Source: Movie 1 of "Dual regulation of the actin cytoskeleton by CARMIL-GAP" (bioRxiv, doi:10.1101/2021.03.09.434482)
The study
CARMIL proteins regulate actin through Capping Protein. CARMIL-GAP also carries a GAP domain for Rac-type GTPases. The authors compare wild-type and CARMIL-GAP null Dictyostelium cells in actin-based processes, including the uptake of particles.

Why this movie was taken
It is one example from an assay that follows single cells after they touch a yeast particle, a large target for phagocytosis. The cell is wild type (AX3), with no fluorescent label. It is shown in transmitted light (DIC, grey). Red is heat-killed budding yeast labelled with the dye TRITC. Cells and yeast were mixed 1:5 in HL5 medium in a chambered cover glass at about 20 °C. Single panel. In the assay, time zero is contact between cell and yeast. The printed clock runs from 00:00 to 05:00, taken as min:s. The legend says one image every 5 s for 2 min, which does not match the clock or the 95 frames, so the frame interval is unsure. No scale bar is seen in the frames supplied.

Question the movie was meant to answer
What happens between the cell and the yeast particle after contact, and when?

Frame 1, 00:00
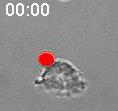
This wild-type Dictyostelium amoeba is at the first step of phagocytosis: it touches a yeast but has not visibly begun to engulf it. The yeast sits against the cell margin with most of its surface exposed, and no cup arms flank it. A short pointed projection lies nearby along the same margin, but it does not embrace the particle. The interior is granular, as expected of a cell packed with vesicles and organelles.

Dictyostelium feeds by engulfing microbes. From other work, surface receptors bind the particle, and Rac-type GTPases drive Arp2/3-dependent actin assembly that pushes membrane around it as a cup. The rim must then close, and the actin coat disassemble, to release a phagosome inside. CARMIL-GAP could act here in two ways, by regulating Capping Protein, which stops filament growth, and by switching Rac off through its GAP domain.

The yeast is heat-killed, so any engulfment must be the cell's work. It is also a demanding target, about a third of the cell's length across. TRITC reports the yeast's position; actin is unlabelled, so its activity must be inferred from cell shape. The assay asks whether contact leads to a cup, and whether that cup closes or lets go, and how quickly.

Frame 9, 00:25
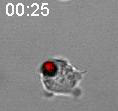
The amoeba has moved from contact to engulfment, building a cup and drawing the yeast into its outline within about 25 s. From 00:09 to 00:16 the margin rises on both sides of the yeast's base while its outer half stays exposed. By 00:22 the particle sits much deeper, with cytoplasm along its inner side and flanks. This probably reflects Rac-driven, Arp2/3-dependent actin pushing the rim outward while adhesion keeps the membrane against the yeast, although actin itself is not seen.

The cell also remodels elsewhere: the pointed projection near the yeast is withdrawn, the spindly extension at the opposite end shortens, and the body becomes compact. It may be redirecting actin and membrane to the cup, with myosin II contraction helping to round the body.

Closure is unproven, because the yeast's outer face still lies at the cell edge with no clear membrane beyond it. The abrupt TRITC dimming and dark yeast rim suggest a focus shift, so they are not evidence of a sealed or acidified phagosome.

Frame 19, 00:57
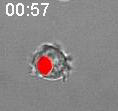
The amoeba has drawn the yeast inside its outline and now protrudes elsewhere, but whether the cup has closed cannot be seen. By 00:32 a cell margin appears to run outside the particle's formerly exposed face, and by 00:41 to 00:51 cytoplasm flanks it in this focal plane. A yeast held in a deep cup whose mouth faces up or down would look the same. In other Dictyostelium cells, cups around budded yeast can stall for minutes and then either advance or let go (PMC3022777), so half a minute is too early to assume sealing.

Between 00:25 and 00:38 the yeast moves about two-thirds of its diameter away from the side where it was first touched. From 00:35 the cell extends a thin sheet there. Granular cytoplasm fills the sheet by 00:51, and the whole body, yeast included, shifts back toward it by nearly one yeast diameter, leaving ragged projections, probably retraction fibres, along other edges. Rac and Arp2/3 activity has probably moved from the cup to this new front, although neither is labelled.

TRITC rises and falls repeatedly and is bright at 00:57. It is fairly pH-insensitive, so this probably reflects changes in the yeast's depth rather than phagosome maturation.

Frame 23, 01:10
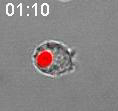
The amoeba keeps the yeast within its outline, so its hold is steady, although this does not show that the cup has sealed. A smooth, continuous margin now runs past the particle, and by 01:07 to 01:10 cytoplasm separates the yeast from the edge it nearly touched at 00:57. No cup reopens in this plane and the yeast is not pushed out, but an opening above or below the focal plane cannot be excluded.

Within the cell, the yeast shifts by about a third of its diameter and its outline goes from an upright oval to a rounder, tilted one, so it has probably turned. A particle in a phagosome or a deep cup could be turned by cytoplasmic flow, but whole-cell movement could also turn it.

The cell withdraws the small projections beside the yeast by about 01:04 and becomes a compact oval, lengthening a little away from the particle, where knobby projections persist. Cortical tension, probably from myosin II, may be smoothing the surface. There is little net displacement and no clear leading edge, so the shift toward the earlier sheet has not become sustained migration.

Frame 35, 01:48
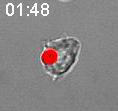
The amoeba keeps the yeast and rebuilds its polarity around it, with the new front probably forming on the side away from the particle. It first pushes out blunt lobes flanking the yeast, most marked at 01:23 to 01:29, then draws them in. By 01:42 the formerly knobby opposite side has become a broad, smooth, convex margin, which has advanced slightly by 01:48. The yeast-side margin retreats by roughly half a yeast diameter, leaving small spikes beside the particle and along the flank.

Short-lived competing protrusions probably reflect Rac-driven actin assembly switching sites, with myosin II pulling in the losing side; neither is labelled.

The yeast rounds in outline again, suggesting further turning, and is again pressed against the cell edge, as at 00:57. A thin margin still seems to pass outside it, and it travels with the cell, so retention is more likely than cup reopening, though the separation seen at 01:10 was temporary.

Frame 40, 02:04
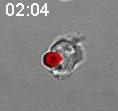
The amoeba rounds up and then pushes a thin sheet out from the side opposite the yeast, leaving the particle at its probable rear. The angular corner beside the yeast, still drawn out at 01:55, is pulled in by 01:58, while the opposite margin stalls. A thin, nearly granule-free fringe then spreads past the granular body there, becoming wider and ragged by 02:04. Rac-driven, Arp2/3-dependent actin assembly probably builds this organelle-excluding sheet, while myosin II tension rounds the body; neither is labelled.

The yeast does not leave. It shifts slightly with the cell and tilts into an oval, but by 02:04 it bulges, with shallow notches where the cell outline meets it. A cortex tightening around a stiff, enclosed particle would produce this, but so would a cup that is still open or reopening. The bright line outside the yeast could be partly optical, so retention is clearer than sealing. The lower TRITC signal at 02:04 probably reflects focus.

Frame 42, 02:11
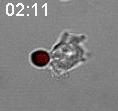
The amoeba expels the yeast. Between 02:04 and 02:08 the particle moves outward by roughly three-quarters of its own diameter while the cell body stays nearly in place, so the cell has pushed it out rather than crawled away. By 02:08 the yeast is outside the cell outline, joined only at a narrow contact, and at 02:11 it remains there, probably still adherent.

This favours the open-cup reading of the 02:04 bulge: the cup probably never sealed. In other Dictyostelium cells releasing yeast from a failed cup, actin around the particle disassembles first, adhesion alone does not hold the particle against the cell's internal pressure, and myosin II gathers at the border of the retracting cup (PMC3022777). The same sequence probably operates here, but neither actin nor myosin II is labelled. Rapid exocytosis of a sealed phagosome is less likely, since remnants are usually expelled after much longer processing.

After release, the cell becomes angular, tapering toward the yeast and extending pointed projections on the far side. The abrupt TRITC dimming with a sharp bright halo is how a yeast resting on the glass looks, so the particle has probably dropped to the substrate as the cell let it out.

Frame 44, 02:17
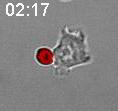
The amoeba keeps hold of the expelled yeast and widens its grip, so expulsion has not ended the encounter. The narrow contact of 02:11 broadens by 02:14 and becomes a wide, flattened interface by 02:17, with cell margin reaching toward both shoulders of the particle. The yeast moves by about three-tenths of its diameter in the direction the cell margin shifts, so it is probably being towed, which strengthens the case for persistent adhesion. Receptor binding spreading over the yeast wall, or renewed actin-driven protrusion, could widen the contact. No arms yet rise around the yeast, so a second cup is not established.

Elsewhere the cell stretches out a corner on the far side and raises two projections with a concave margin between them. Rac-driven actin assembly probably supports these. The concavity could be a macropinocytic cup, common in axenic strains feeding in HL5, but a spreading edge held at two points would look similar.

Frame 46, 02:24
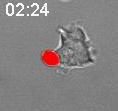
The amoeba pulls the expelled yeast along as it spreads away from it, and probably lifts it off the glass, but does not start a second engulfment. The yeast moves toward the cell by about a third of its diameter, mostly after 02:20, while the far corner advances less. The contact site is therefore retracting as well as following the cell. The interface stays broad and the flank above it becomes concave, as expected if adhesion holds the yeast while rear cortical tension, probably from myosin II, draws that side in. No arms advance around the particle's outer half.

Away from the yeast, the two projections seen at 02:17 widen, and by 02:24 a granule-poor sheet occupies the space between them, with new small projections on the far flank. This makes a spreading, probably Rac- and Arp2/3-driven front likelier than the macropinocytic cup I suggested, though a cup seen obliquely remains possible.

The yeast's TRITC brightens and its bright halo fades, the reverse of its change on release. The adherent cell has probably raised it from the substrate, which is not uptake.

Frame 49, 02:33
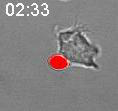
The amoeba keeps drawing the expelled yeast in against its body but still does not engulf it again. The yeast moves steadily by about half its diameter, while the nearby flank fills out from concave to nearly straight, so the particle now sits at a cell corner. Adhesion plus cortical contraction probably pulls it in. The small fringe beside the contact disappears by 02:30, and no arms pass around the yeast's outer half. Its bright rim also follows the free face, so it is probably refraction rather than a cup.

The sheet I called a likely front proves transient. Granular cytoplasm fills it by 02:27, then its margin pulls back, leaving fine threads, probably retraction fibres. Meanwhile a rounded knob swells on the far flank and the far corner extends, so protrusion is probably switching sites. By 02:33 a curved boundary appears inside the retracting side. It could be a membrane fold, a closing macropinocytic cup or a vacuole.

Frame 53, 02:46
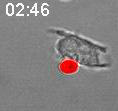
The amoeba stretches away from its former yeast-side corner and carries the yeast along its flank, still without engulfing it. The yeast moves toward the far side by about three-fifths of its diameter while the cell's rear margin stays nearly in place and rounds into a lobe by 02:46. The particle therefore passes from the corner to beneath the flank, probably through adhesion to cortex that is shifting as the cell elongates. Its outer face remains bare, so the closer apposition is not a second cup.

At the far side, the earlier knob merges into a broad extension by 02:36. From 02:43 two prongs advance with a pale, granule-free space between them, which may be an actin-rich sheet or the open mouth of a macropinocytic cup. Rac-driven actin assembly probably supports either. A thin process also grows rearward from the opposite corner, so polarity is not fully settled.

The curved internal boundary of 02:33 does not persist as a clear vacuole, making a transient membrane fold likelier.

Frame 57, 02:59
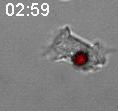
The amoeba starts what is probably a second attempt to engulf the same yeast, lifting it as the cell flattens around it. Little changes until 02:49. By 02:52 a ragged fringe forms along the flank beside the particle, and by 02:56 cell margin extends on both sides of it. The yeast then moves over the cell's footprint, about four-fifths of its diameter overall. By 02:59 cytoplasm flanks it, and a thin, uneven margin appears to pass beyond its outer face. Persistent adhesion probably let the cell rebuild a Rac- and Arp2/3-driven cup where it already held the particle, although actin is unlabelled.

The yeast's TRITC dims while its halo disappears and its edge softens, the look of a yeast suspended above the glass. The particle has probably been raised, either in a cup that opens upward or on top of a spreading cell. These cannot be separated in one plane, and closure is unproven.

Elsewhere the two far prongs pull back, and a ragged, granule-poor sheet fills the gap between them and reaches past the yeast. The rear lobe also spreads into a thin, ragged edge. The cell has begun to give up its elongated polarity and flattens around the yeast.

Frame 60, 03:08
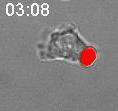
The amoeba reverses its polarity and abandons the apparent second engulfment within about 9 s. Its body shifts by nearly one yeast diameter away from the formerly pronged end, which now retracts and becomes the rear, and the yeast is left there with its outer half apparently bare. The thin margin beyond the particle is largely gone by 03:02. The ragged sheet at that end then shrinks to a small triangle by 03:05 and disappears by 03:08. The yeast itself moves about half its diameter the other way, mostly after 03:02, so it slides out of the cell's footprint as well as being left behind. The 02:59 sheet may therefore have been a cup that failed to close, or only a spreading edge beneath the yeast. A tightly stretched membrane over the outer face remains possible, but its bright edge could be refraction.

At the opposite end, a granule-poor band widens by 03:05, with small rounded projections beyond the body. Rac-driven actin assembly has probably moved to this new front while myosin II retracts the yeast-side sheet, as it does at the border of other retracting cups (PMC3022777); neither is labelled. Adhesion persists. TRITC brightens and the yeast's edge sharpens, so the raised particle is probably descending again.

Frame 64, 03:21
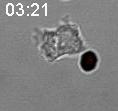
The amoeba is letting go of the yeast again, reducing its hold to a narrow strand as it spreads away. Cytoplasm still meets much of the particle's inner side until 03:15. The yeast then shifts outward by about a quarter of its diameter and turns by 03:18, and by 03:21 only a thin taper touches its near shoulder. The yeast moves little overall, so the cell's rear is mainly peeling back. Myosin II tension probably pulls that rear in while adhesion holds at one last patch. The yeast's exposure argues against a tightly stretched membrane enclosing it at 03:08.

Away from the yeast, several lobes compete from 03:12, and granular cytoplasm fills the far side by 03:21, supporting repolarization, probably Rac-driven. A bright line crosses the cell behind this region, perhaps a fold between merged lobes.

From 03:12 TRITC fades to almost nothing as the yeast turns black with a sharp bright halo, as it did when expelled at 02:08. The loosely held particle has probably sunk back onto the glass, so this is not acidification.

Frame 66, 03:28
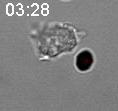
The amoeba breaks its last visible hold on the yeast. The taper that touched the particle at 03:21 is gone by 03:24, replaced by a rounded cell corner with a narrow gap beside it, and the gap remains at 03:28. Myosin II-driven retraction probably pulled the strand off once the remaining adhesion failed, though neither is labelled.

Separation may still be incomplete. The yeast shifts by about a quarter of its diameter in the direction the cell's rear is retreating, first slightly outward and then back toward the cell. An unresolved tether could be towing it, but free drift is possible over so short a distance.

The cell keeps spreading on the far side, where a thin granule-poor fringe and blurred projections extend by 03:28, probably from Rac-driven actin assembly. It also puts out a small triangular projection near the yeast, but this does not point at the particle, so it is not a new cup. The bright internal line bends by 03:24 and breaks into patches by 03:28, supporting a transient fold.

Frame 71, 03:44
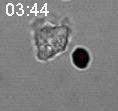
The amoeba does not visibly regain its hold on the yeast. It rounds up and sends out new protrusions elsewhere, with no cup arms facing the particle. The triangular projection near the yeast thins to a thread by 03:31 to 03:34 and is gone by 03:37, so it was probably a failing protrusion leaving a retraction fibre.

Cortical tension, probably from myosin II, may explain the compact shape at 03:34 to 03:37. A ragged, granule-free sheet then spreads from the flank away from the yeast. Granular cytoplasm pushes into it by 03:40, making a blunt lobe by 03:44. Rac-driven actin assembly probably builds the sheet before cytoplasm flows in. Blurred projections on the opposite flank may be lifted off the glass, so the front is still unsettled.

The yeast turns and shifts about a quarter of its diameter, broadly the way the cell's near margin retreats. A loose yeast newly settled on the glass jiggles and turns by as much without any cell pulling it, so this needs no unseen tether, and the gap persists.

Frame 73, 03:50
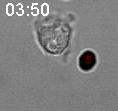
The amoeba and yeast move clearly apart. The gap roughly doubles as the particle shifts away by about two-fifths of its diameter, mostly by 03:47, and turns. The cell's near margin does not push it, so drift or Brownian motion of a loose yeast is likelier than cell-driven movement. This motion opposes the cell's retreat, which argues against an unseen tether, though a slack thread remains possible.

The cell withdraws the blunt lobe of 03:44, leaving a smooth, rounded rear by 03:50, probably through myosin II-driven cortical contraction. On the opposite side, blurred projections persist and spread, including a small outlying knob. This supports a new front there, probably driven by Rac and Arp2/3, with parts perhaps lifted off the glass.

A faint projection about half a yeast diameter long also grows from the yeast-side margin. It passes beside the particle rather than reaching it, so the cell may be exploring, but there is no new contact or cup.

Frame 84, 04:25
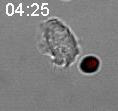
The amoeba reverses direction and reaches back to the yeast, regaining close apposition, but it starts no cup. The far-side front I favoured at 03:50 spreads until 03:56, then pulls in, so it was transient. From 03:56 to 04:03 a blurred, knobbed projection, probably lifted off the glass, extends from the yeast-side flank. Granular cytoplasm fills its base by 04:09, making a tapered corner that nearly closes the gap. The projection passes beside the particle, so this could be chance exploration rather than attraction to the yeast.

The corner blunts by 04:19, leaving small projections, yet the cell margin lies almost against the yeast at 04:25. Contact is likely but unresolved. The yeast's jiggling dies away from 03:56 and it is nearly still by 04:16, before the closest approach, so it has probably stuck to the glass. The absence of towing therefore does not show whether the cell has gripped it.

The cell also elongates and, from 04:12, builds a thin lobe on the opposite flank that widens by 04:25. Rac-driven actin assembly, unlabelled here, is probably still switching between sites.

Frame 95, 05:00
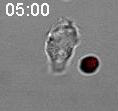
The amoeba leaves the yeast again without a new cup. Its margin stays close until about 04:32, then draws away as the cell elongates past the particle, leaving a clear gap of about half a yeast diameter by 05:00. The yeast stays still throughout. Any contact at 04:25 was therefore too weak to pull it off the glass, or never formed. In other work, tight attachment to a surface is one reason phagocytes give up a particle (PMC3022777).

The lobe on the opposite flank pulls in by 04:38, leaving a thin process, probably a retraction fibre. Protrusion shifts to both ends: a ragged sheet at one fills with granular cytoplasm by 04:48, then partly retracts, while the other spreads as a squared, granule-poor sheet by 04:35 and narrows to a long, slender process by 04:51. By 05:00 that end bears a blunt, granule-free lobe. It could be a Rac-driven pseudopod or a pressure-driven bleb; without labelled actin these cannot be separated.

By the clock, the main sequence was cup formation within 25 s, prolonged retention, expulsion near 02:08, a brief apparent second attempt near 02:59 and visible detachment by 03:24. Even a wild-type cell can fail to complete uptake of a large particle.

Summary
Dictyostelium engulfs particles by binding them and pushing an actin-rich membrane cup around them. The cup must seal before the particle counts as taken up. From other work, Rac and Arp2/3 drive the cup, and myosin II, not needed for yeast uptake, gathers at cups that retract (PMC3022777); none is labelled here. This wild-type amoeba touches the yeast at 00:00, raises margins beside it by 00:16 and draws it into its outline by about 00:25. It then holds the particle for about 1.6 min while protrusions switch sites. At 02:04 the yeast bulges from a rounded cell, and by 02:08 it is outside, probably on the glass. The cell keeps hold, pulling the yeast along through 02:46 and probably lifting it. A margin briefly flanks it at 02:59, probably a second cup, but the cell reverses its polarity and withdraws by 03:08. The last visible link breaks by 03:24, and the yeast settles and becomes still by about 04:16. The cell comes close again around 04:25, without a new cup, and leaves by 05:00. The likeliest overall reading is a cup that formed quickly but never sealed.

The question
After contact, the cell builds a cup within about 25 s, retains the yeast until about 02:04, expels it by 02:08, stays attached until about 03:21 and separates visibly by 03:24. The movie answers this sequence clearly: 00:00 shows contact, 02:04 the yeast bulging at the margin, 02:33 an outside yeast still held, 03:28 separation and 05:00 no uptake. It answers only partly whether the first cup ever closed and whether 02:59 was a true second cup, because membrane and actin are unlabelled and each image is one plane. The times depend on an uncertain clock. One wild-type cell cannot show CARMIL-GAP's role or how often uptake fails.

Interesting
1. The cell expels the yeast after a long hold, within one frame interval. In other Dictyostelium cells, release from an open cup follows actin disassembly, with internal pressure pushing the particle out (PMC3022777). The expulsion is clear; its cause here is uncertain. A membrane-impermeant quencher or fluid dye with 3D membrane imaging would test sealing, and an actin reporter in wild-type and myosin II-null cells would separate loss of the actin clamp from contraction.

2. The amoeba holds the yeast for over a minute after expulsion, and probably lifts it, yet uptake fails. This fits other evidence that adhesion alone does not hold a particle in an open cup (PMC3022777). I am fairly confident of adhesion, less so of the second attempt. An actin or PIP3 reporter could show whether 02:59 was a cup, and cells lacking the adhesion protein SibA or talin could test the hold.

3. A granule-poor sheet spreads opposite the yeast at 02:04, just before expulsion, and a new front also forms opposite it as the second attempt is abandoned by 03:08. A new front may compete with the cup for active Rac or actin. This is speculative, from two events in one cell. Active-Rac and actin reporters in many cells, with locally photoactivated Rac, could test order and cause.

